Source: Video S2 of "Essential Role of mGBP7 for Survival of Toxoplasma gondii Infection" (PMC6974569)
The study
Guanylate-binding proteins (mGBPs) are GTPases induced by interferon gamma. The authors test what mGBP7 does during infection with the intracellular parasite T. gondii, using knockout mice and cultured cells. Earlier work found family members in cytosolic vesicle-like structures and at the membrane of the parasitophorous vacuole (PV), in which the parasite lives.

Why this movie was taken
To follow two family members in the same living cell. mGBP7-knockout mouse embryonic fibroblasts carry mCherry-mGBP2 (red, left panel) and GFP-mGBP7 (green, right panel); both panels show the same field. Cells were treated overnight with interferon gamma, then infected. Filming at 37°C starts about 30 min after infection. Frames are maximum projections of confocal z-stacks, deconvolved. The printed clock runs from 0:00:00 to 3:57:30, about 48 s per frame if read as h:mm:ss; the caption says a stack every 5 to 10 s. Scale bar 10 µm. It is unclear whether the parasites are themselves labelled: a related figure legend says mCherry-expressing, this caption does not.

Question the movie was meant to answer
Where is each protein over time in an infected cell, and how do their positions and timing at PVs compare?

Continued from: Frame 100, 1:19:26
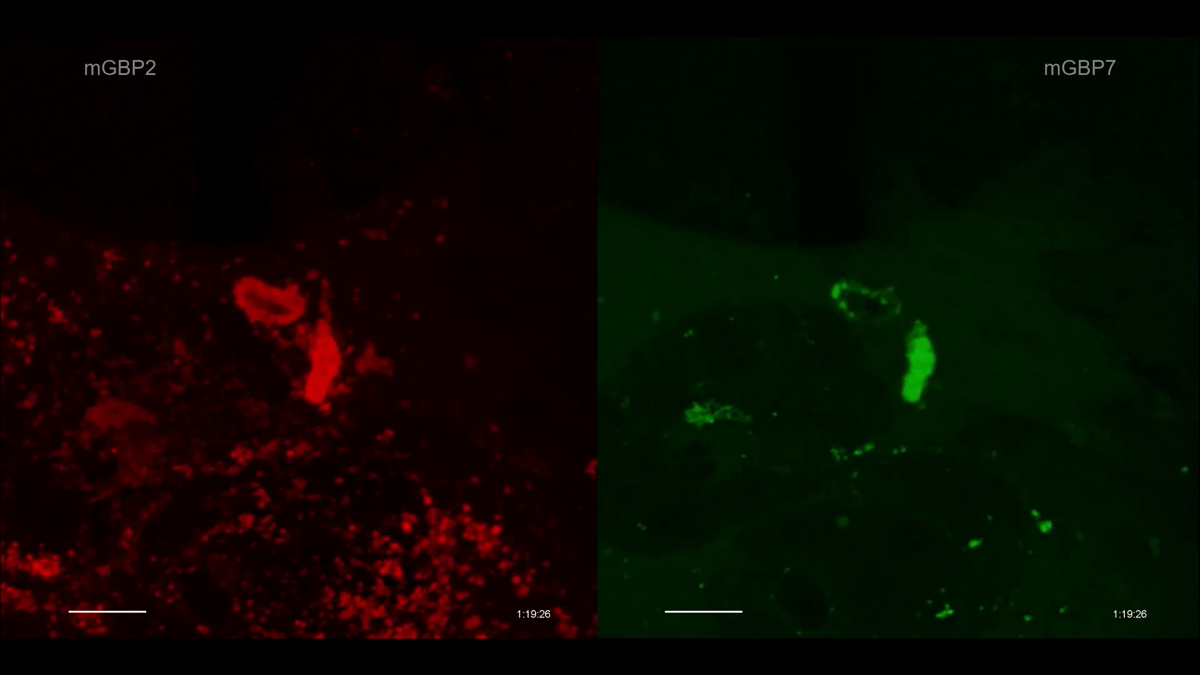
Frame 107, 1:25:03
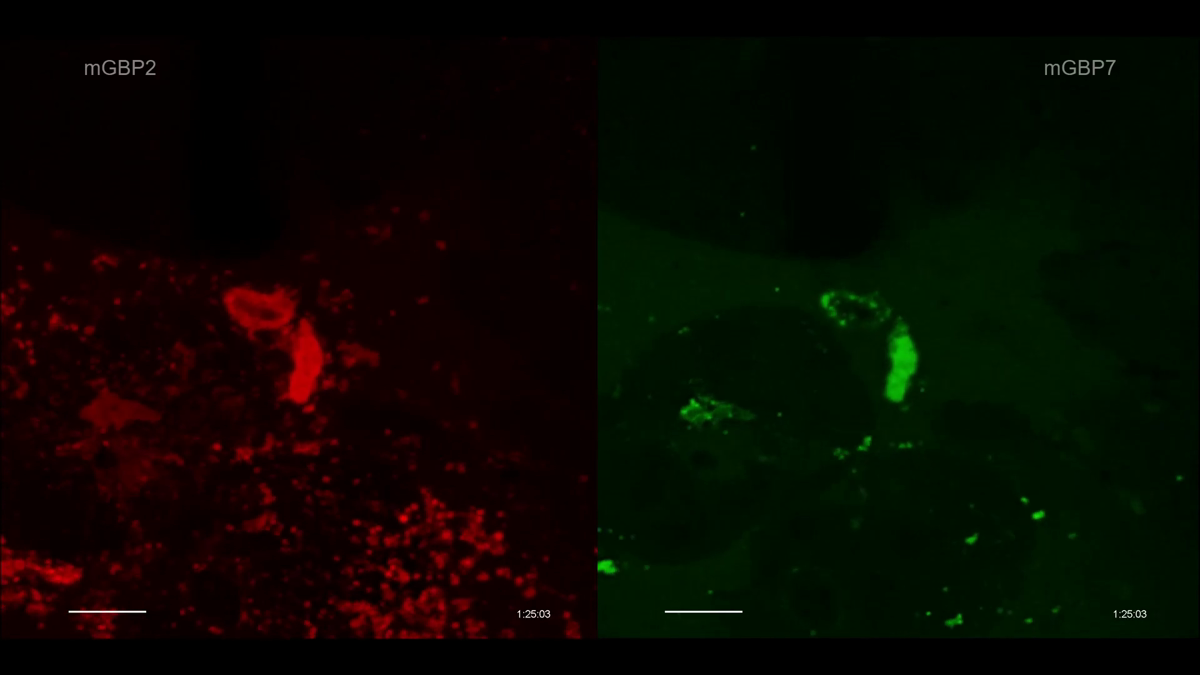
MGBP7 keeps accumulating on the hollow vacuole, gaining nearly another fifth, and its beads now begin to reach over the interior. mGBP2 over the lumen stays at its filled level; what remains of the lumen is a dim slit shrinking to a small pocket, so the filling is not reversing. This favours a lasting change over a passing tilt, though projection cannot separate protein inside from coat above or below. The solid target keeps both proteins as it drifts about 2 µm, slightly closer to this vacuole. The mGBP2 puncta linking the two largely disperse without visibly enlarging either deposit.

Over the large nucleus-like oval, the mGBP2 patch sharpens into an angular, tapering body, and mGBP7 spots run along its edges and tapered end. A flattened or collapsed membrane compartment is possible, but nothing identifies it as a PV.

At the field's far edge beside the lower cell region, mGBP2 clumps become a more continuous elongated body, and a bright mGBP7 deposit appears at its outer end from about 1:23. A similar deposit left view near this edge at about 0:40 and the body is shifting inward, so it has probably moved back into view rather than newly formed.

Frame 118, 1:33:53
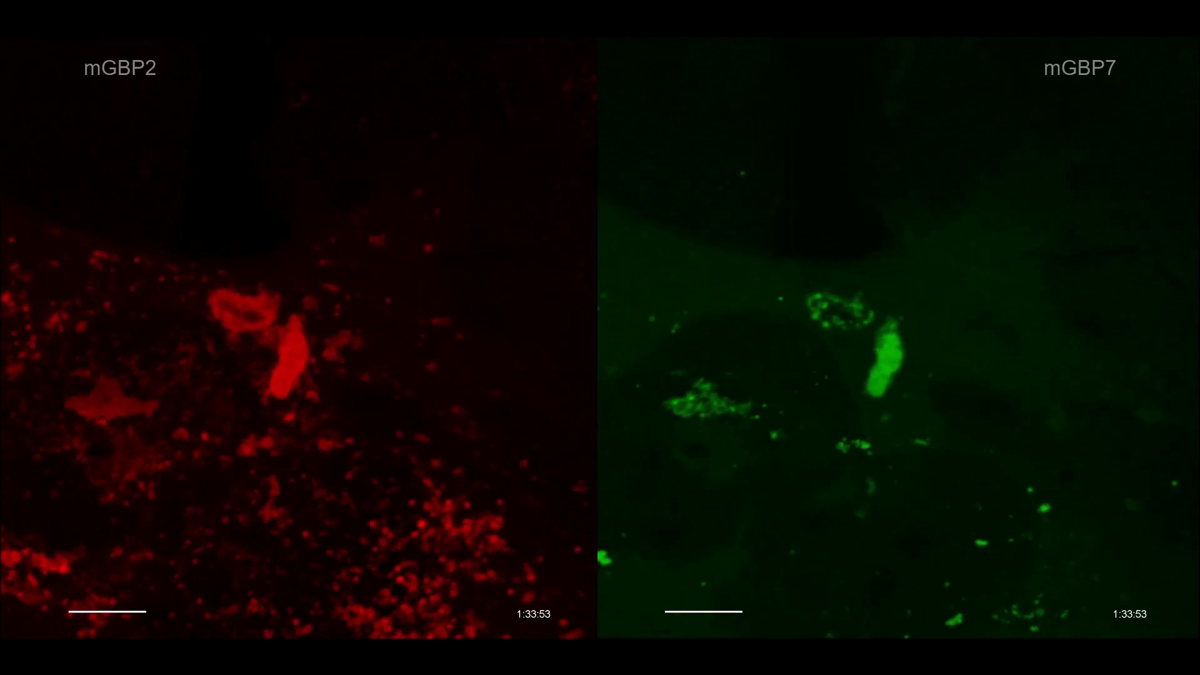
MGBP7 moves in over the hollow vacuole. Its total rises by about a quarter, and by 1:34 the centre, long darker than the cytosol, has reached cytosolic level or more, with beads and loops lying over the interior as strongly as along the rim. mGBP2 stays filled, with one small dimmer pocket. mGBP7 may be following mGBP2 inside, or spreading over the upper and lower membrane, which a projection cannot separate; either way it is no longer confined to the rim. The solid target keeps both proteins, and the two drift about 2 µm together.

The angular mGBP2 body over the large nucleus-like oval gains a peak, brightens and widens slightly, while mGBP7 spots spread from its edges into a mesh over most of it. Both proteins are thus building on the same compartment, whose identity is still unknown. Beside it, a round area low in both proteins becomes clearer but stays uncoated; it could be a vacuole of either host or parasite origin.

At the far edge, the elongated mGBP2 body breaks back into clumps within about two minutes, so it was probably clustered vesicles rather than a vacuole. Its mGBP7 deposit persists, partly out of view.

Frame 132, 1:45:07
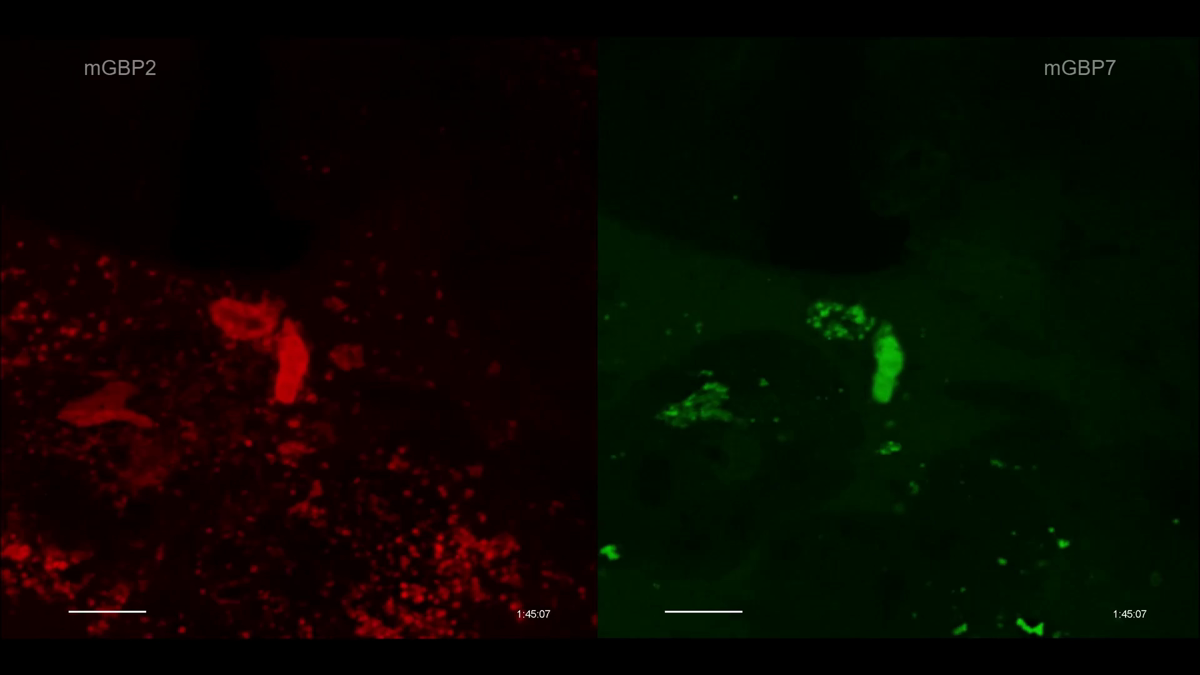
MGBP7 turns the former hollow shell into a densely speckled body. Its total there rises by about a third in eleven minutes, and coarse spots and loops now lie over most of the interior, brighter than along the rim. mGBP2 also rises slightly over the lumen, leaving one small dim pocket. Both proteins are therefore converging on the same body, as expected if mGBP7 follows mGBP2 onto the parasite or over a collapsing vacuole. The solid target keeps both proteins as it turns slightly upright.

Beside its free flank, loose mGBP2 clumps consolidate by about 1:38 into a compact body about 4 µm across that persists with no matching mGBP7. This could be clustered vesicles or a small mGBP2-only compartment; there is no sign that it feeds the target.

The angular body over the large nucleus-like oval flattens by 1:41, then regains a peak beneath its mGBP7 mesh, as a flexible or folded membrane might. The round area beside it fades again, still uncoated.

At the lower edge, scattered mGBP7 spots gather into a bright bent deposit among mGBP2 vesicles. Spots in this region shift several micrometres while the targets barely move, strengthening the case for shear or separating cells.

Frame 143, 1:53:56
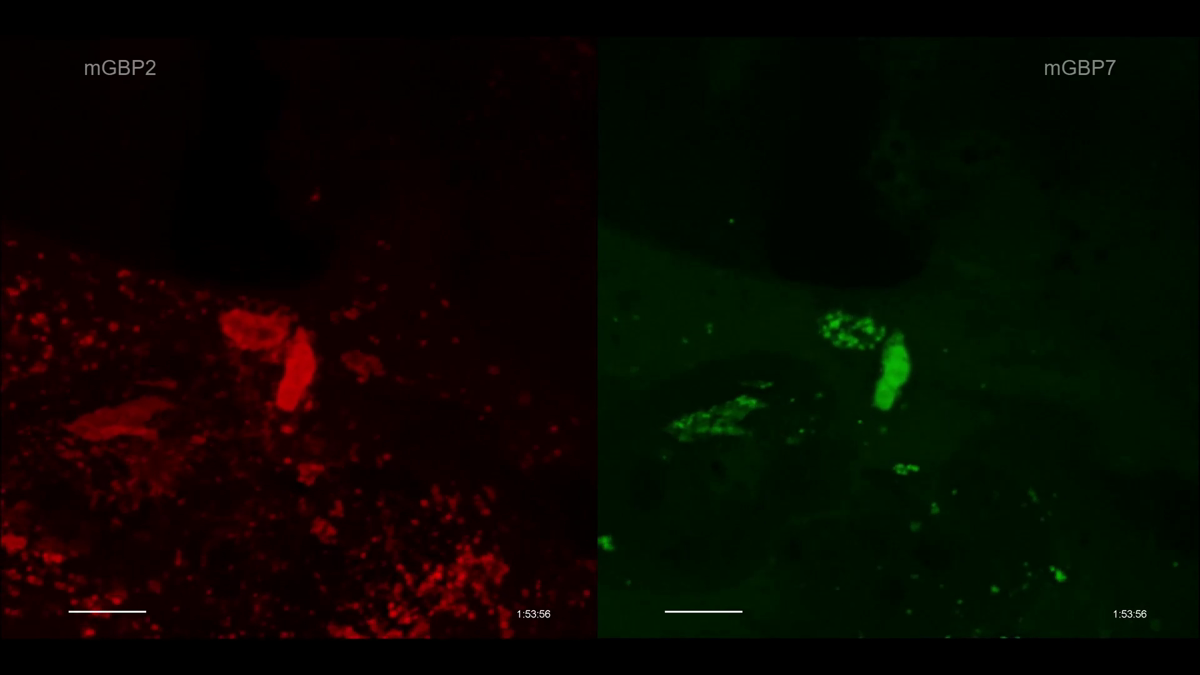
Both proteins now spread over nearly the whole of the formerly hollow vacuole. mGBP7 gains about another tenth and its spots cover almost all the interior, while mGBP2 rises again over what was the lumen, leaving a pocket about 1 µm wide. The outline shrinks slightly, so the vacuole may be collapsing onto its contents as the proteins pack in. It is not yet as evenly filled as the solid target, which keeps both proteins.

The angular mGBP2 body loses its peak and becomes a long, tapering strip, mostly after 1:49. Its mGBP7 mesh stretches with it, so mGBP7 is probably attached to this flexible compartment. mGBP7 spots also line a short mGBP2 streak beside it. The hazy mGBP2 patch below becomes fainter and more granular.

The compact mGBP2-only body near the solid target turns ragged by 1:51, which favours clustered vesicles over a single small compartment.

The bent mGBP7 deposit slides past the lower edge by 1:52. Nearby spots move about 3 µm the same way while the targets move 1–2 µm, so its loss is probably exit, not disassembly.

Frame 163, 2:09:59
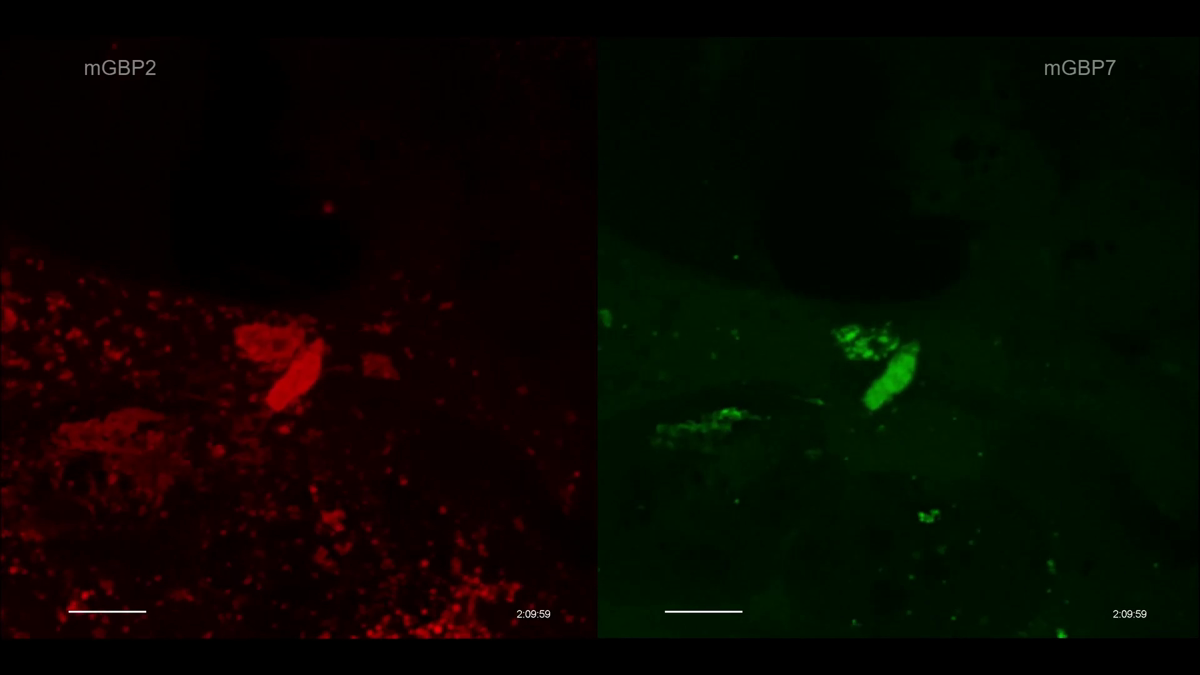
The former hollow vacuole finishes filling. mGBP7 rises by about a seventh to a level nearly ten times that at 0:46, and its loops and short strands now cover the whole interior above the cytosolic haze, with uneven density but few true gaps. mGBP2's dim pocket shrinks to a faint spot. A body that began as an mGBP2 shell now carries both proteins throughout its projection, like a coarser version of the solid target, so that target could have arisen the same way before filming. The solid target tilts strongly but keeps both, and the two are only about 5.5 µm apart.

The weaker compartment over the large nucleus-like oval is losing its continuous form. Its smooth mGBP2 strip turns ragged, with small gaps from about 2:04, and rounded voids open in the hazy patch below. mGBP7 thins over the body and stays brightest along the upper edge and tapered end. The membrane may be fragmenting, or other organelles may be pushing into it.

The mGBP2-only body beside the solid target becomes compact again after 2:04, so a single compartment remains possible.

Below, an mGBP2 cluster and its mGBP7 spots travel about 7 µm together, suggesting shared or tethered membranes; the shorter target drift again supports shear.

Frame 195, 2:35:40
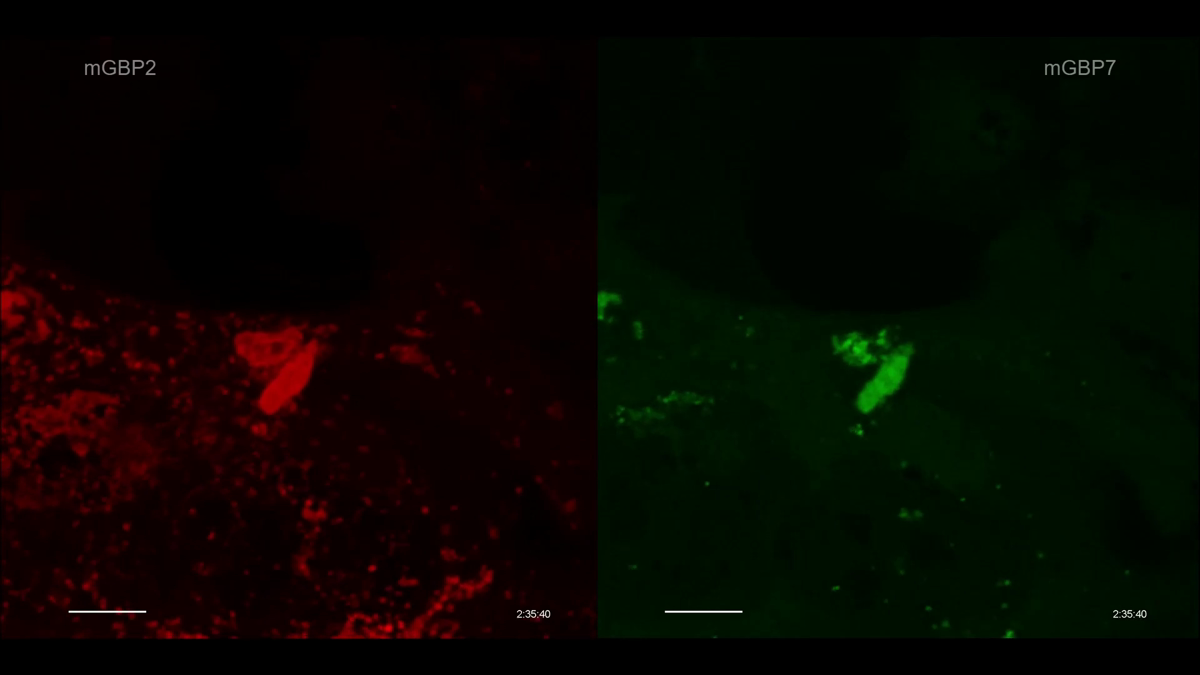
Recruitment of mGBP7 to the former hollow vacuole stops: its total levels off, and the protein rearranges instead, with strands gathering into denser clumps, one becoming a rounded mass about 2 µm wide. mGBP2 shows a slightly clearer pocket about 1 µm across beside it, but that pocket stays several times brighter than the original lumen, so the vacuole is not re-emptying. The solid target keeps both proteins, now about 5 µm away.

The weaker compartment over the large nucleus-like oval keeps breaking up. mGBP2 turns from a ragged strip into a shorter lattice with rounded holes, and the hazy patch below fades. Its mGBP7 mesh thins to scattered spots, mostly by 2:27. The targets fade much less, so fragmentation or loss of the proteins fits better than bleaching, though depth could contribute.

A small cluster carrying both proteins travels in from beside the solid target after about 2:14 and comes close to its lower tip without joining it. The mGBP2-only body loosens into separate clumps, returning the balance to clustered vesicles.

At the far edge, mGBP2 clumps form a partial ring and mGBP7 brightens over it after about 2:27. A newly coated compartment is possible, but it is cut off by the field edge and may be drifting in.

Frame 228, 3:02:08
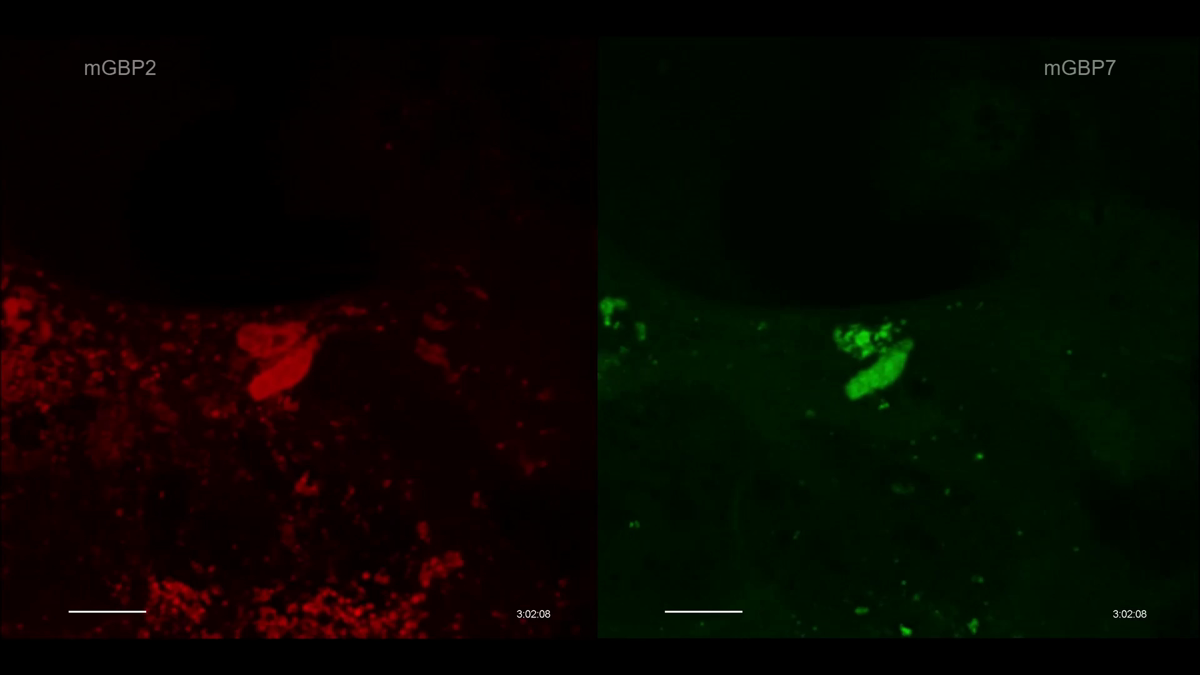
The former hollow vacuole holds its filled state. mGBP7's total rises only slightly, its clumps and rounded mass still cover the interior, and mGBP2's dim pocket changes only modestly, becoming hard to see by about 2:50. Such small shifts could be depth or tilt, but the original dark lumen never returns. The solid target turns flatter and keeps both proteins. The small cluster near its tip splits at about 2:38; one part, positive for both proteins, touches the tip from about 2:40 to 2:45, then sits beside the flank without merging. A brief docking or tether is possible, but delivery is not shown.

The weaker compartment over the large nucleus-like oval loses its mGBP7 while its mGBP2 disperses. The mGBP2 lattice slides toward the field edge and crumbles into coarse grains that merge with nearby vesicles. The thinning mGBP7 mesh follows it, then almost vanishes between about 2:53 and 3:02. mGBP7 probably detached or scattered as the membrane broke up, although drift in depth or out of view may add to the loss.

The far-edge mGBP2 ring never closes, and its mGBP7 splits into clumps, weakening my newly coated compartment idea.

Below, mGBP2 vesicles crowd in with only scattered mGBP7. A paired cluster there moves about 3 µm toward the targets, so some of that crowd probably drifted into view.

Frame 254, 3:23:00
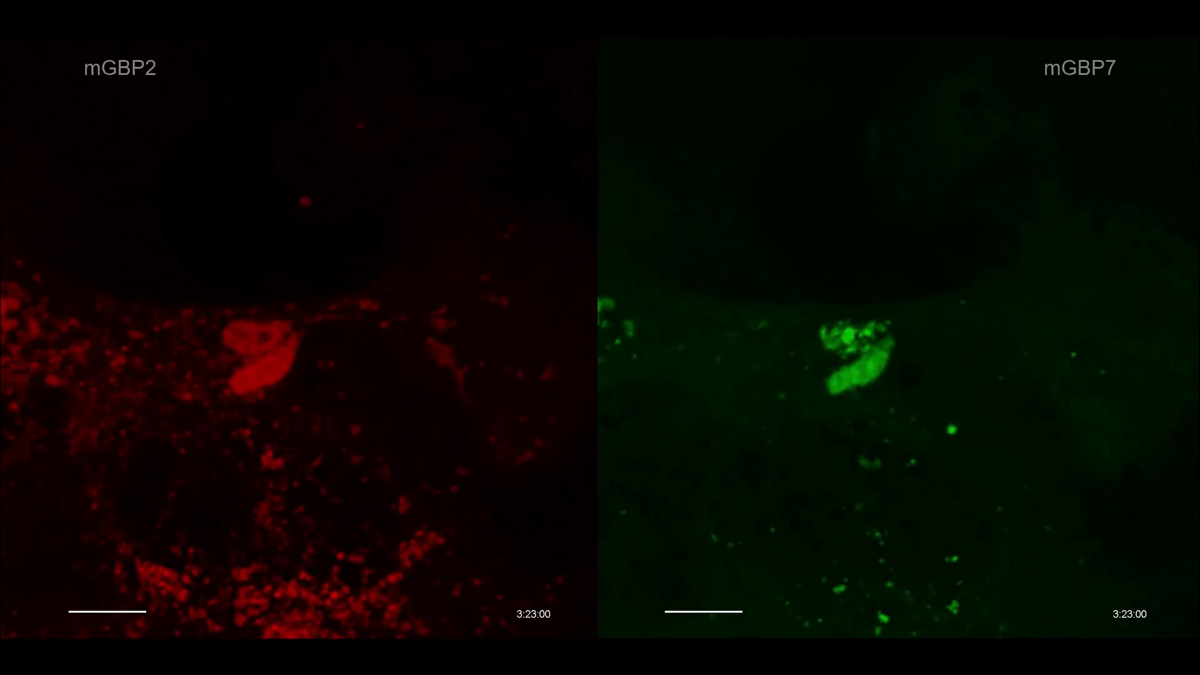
The two PV targets stay stable as their surroundings move past them. In the former hollow vacuole, mGBP2 again shows one small, clearer pocket about 1 µm wide, but it stays about four times brighter than the original lumen; a little tilt could reveal it, and the vacuole has not re-emptied. mGBP7 stays level and covers nearly the whole footprint as dense clumps, so both proteins now occupy the same body, with mGBP7 the more uneven. The solid target keeps both proteins while looking shorter and more bent. The last mGBP7 spots near its flank disappear without visibly enlarging it.

In the cell region below, one mGBP7 spot brightens into a compact body about 1 µm across with only a weak mGBP2 partner. mGBP7 may be clustering on a small vesicle or self-assembling, though a rise into better focus is possible. It moves about 4 µm toward the targets, but so does the paired mGBP2–mGBP7 cluster nearby, while the targets drift only about 2 µm. Bulk movement or shear therefore explains its approach better than directed delivery.

At the far edge, mGBP7 clumps shrink, partly by leaving view.

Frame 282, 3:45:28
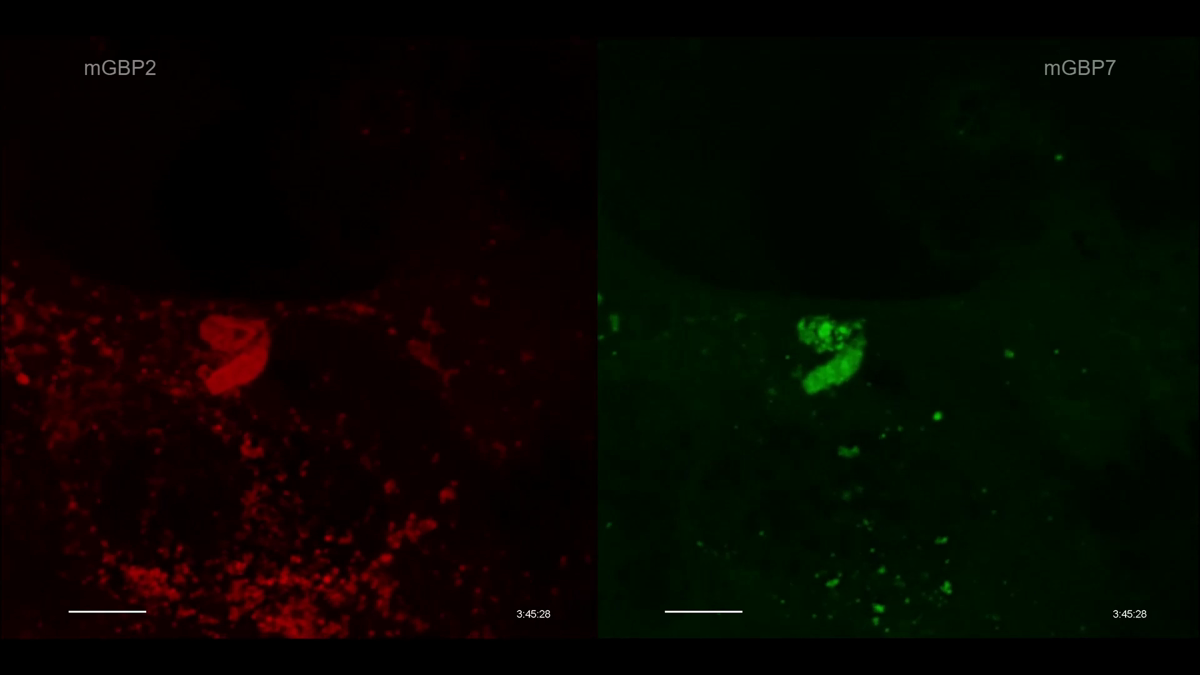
The solid target puts out a small membrane body. From about 3:31 a bump carrying both proteins rises from its flank near the lower tip, and by 3:45 it has become a hollow mGBP2 loop nearly 2 µm across with weaker mGBP7. No separate loop is seen arriving first, so budding or pulling-out of coated membrane fits better than vesicle docking, although a compartment hidden beneath the target could have slid out. Otherwise the target keeps both proteins; its mGBP2 has faded by about a third since the start, which bleaching may largely explain.

The former hollow vacuole stays filled. mGBP2 keeps one small pocket, and mGBP7's clumps form a more connected pattern over almost the whole body. The dark seam separating it from the solid target becomes clearer, so the two remain distinct.

The compact mGBP7 body in the region below stops growing and still lacks a comparable mGBP2 partner, so it looks like a limited cluster rather than the start of a new coat. It moves about 2.5 µm and the nearby paired cluster about 3 µm, much as the targets do, while vesicles lower down move less. That again fits bulk cytoplasmic movement with some shear rather than delivery to the PVs.

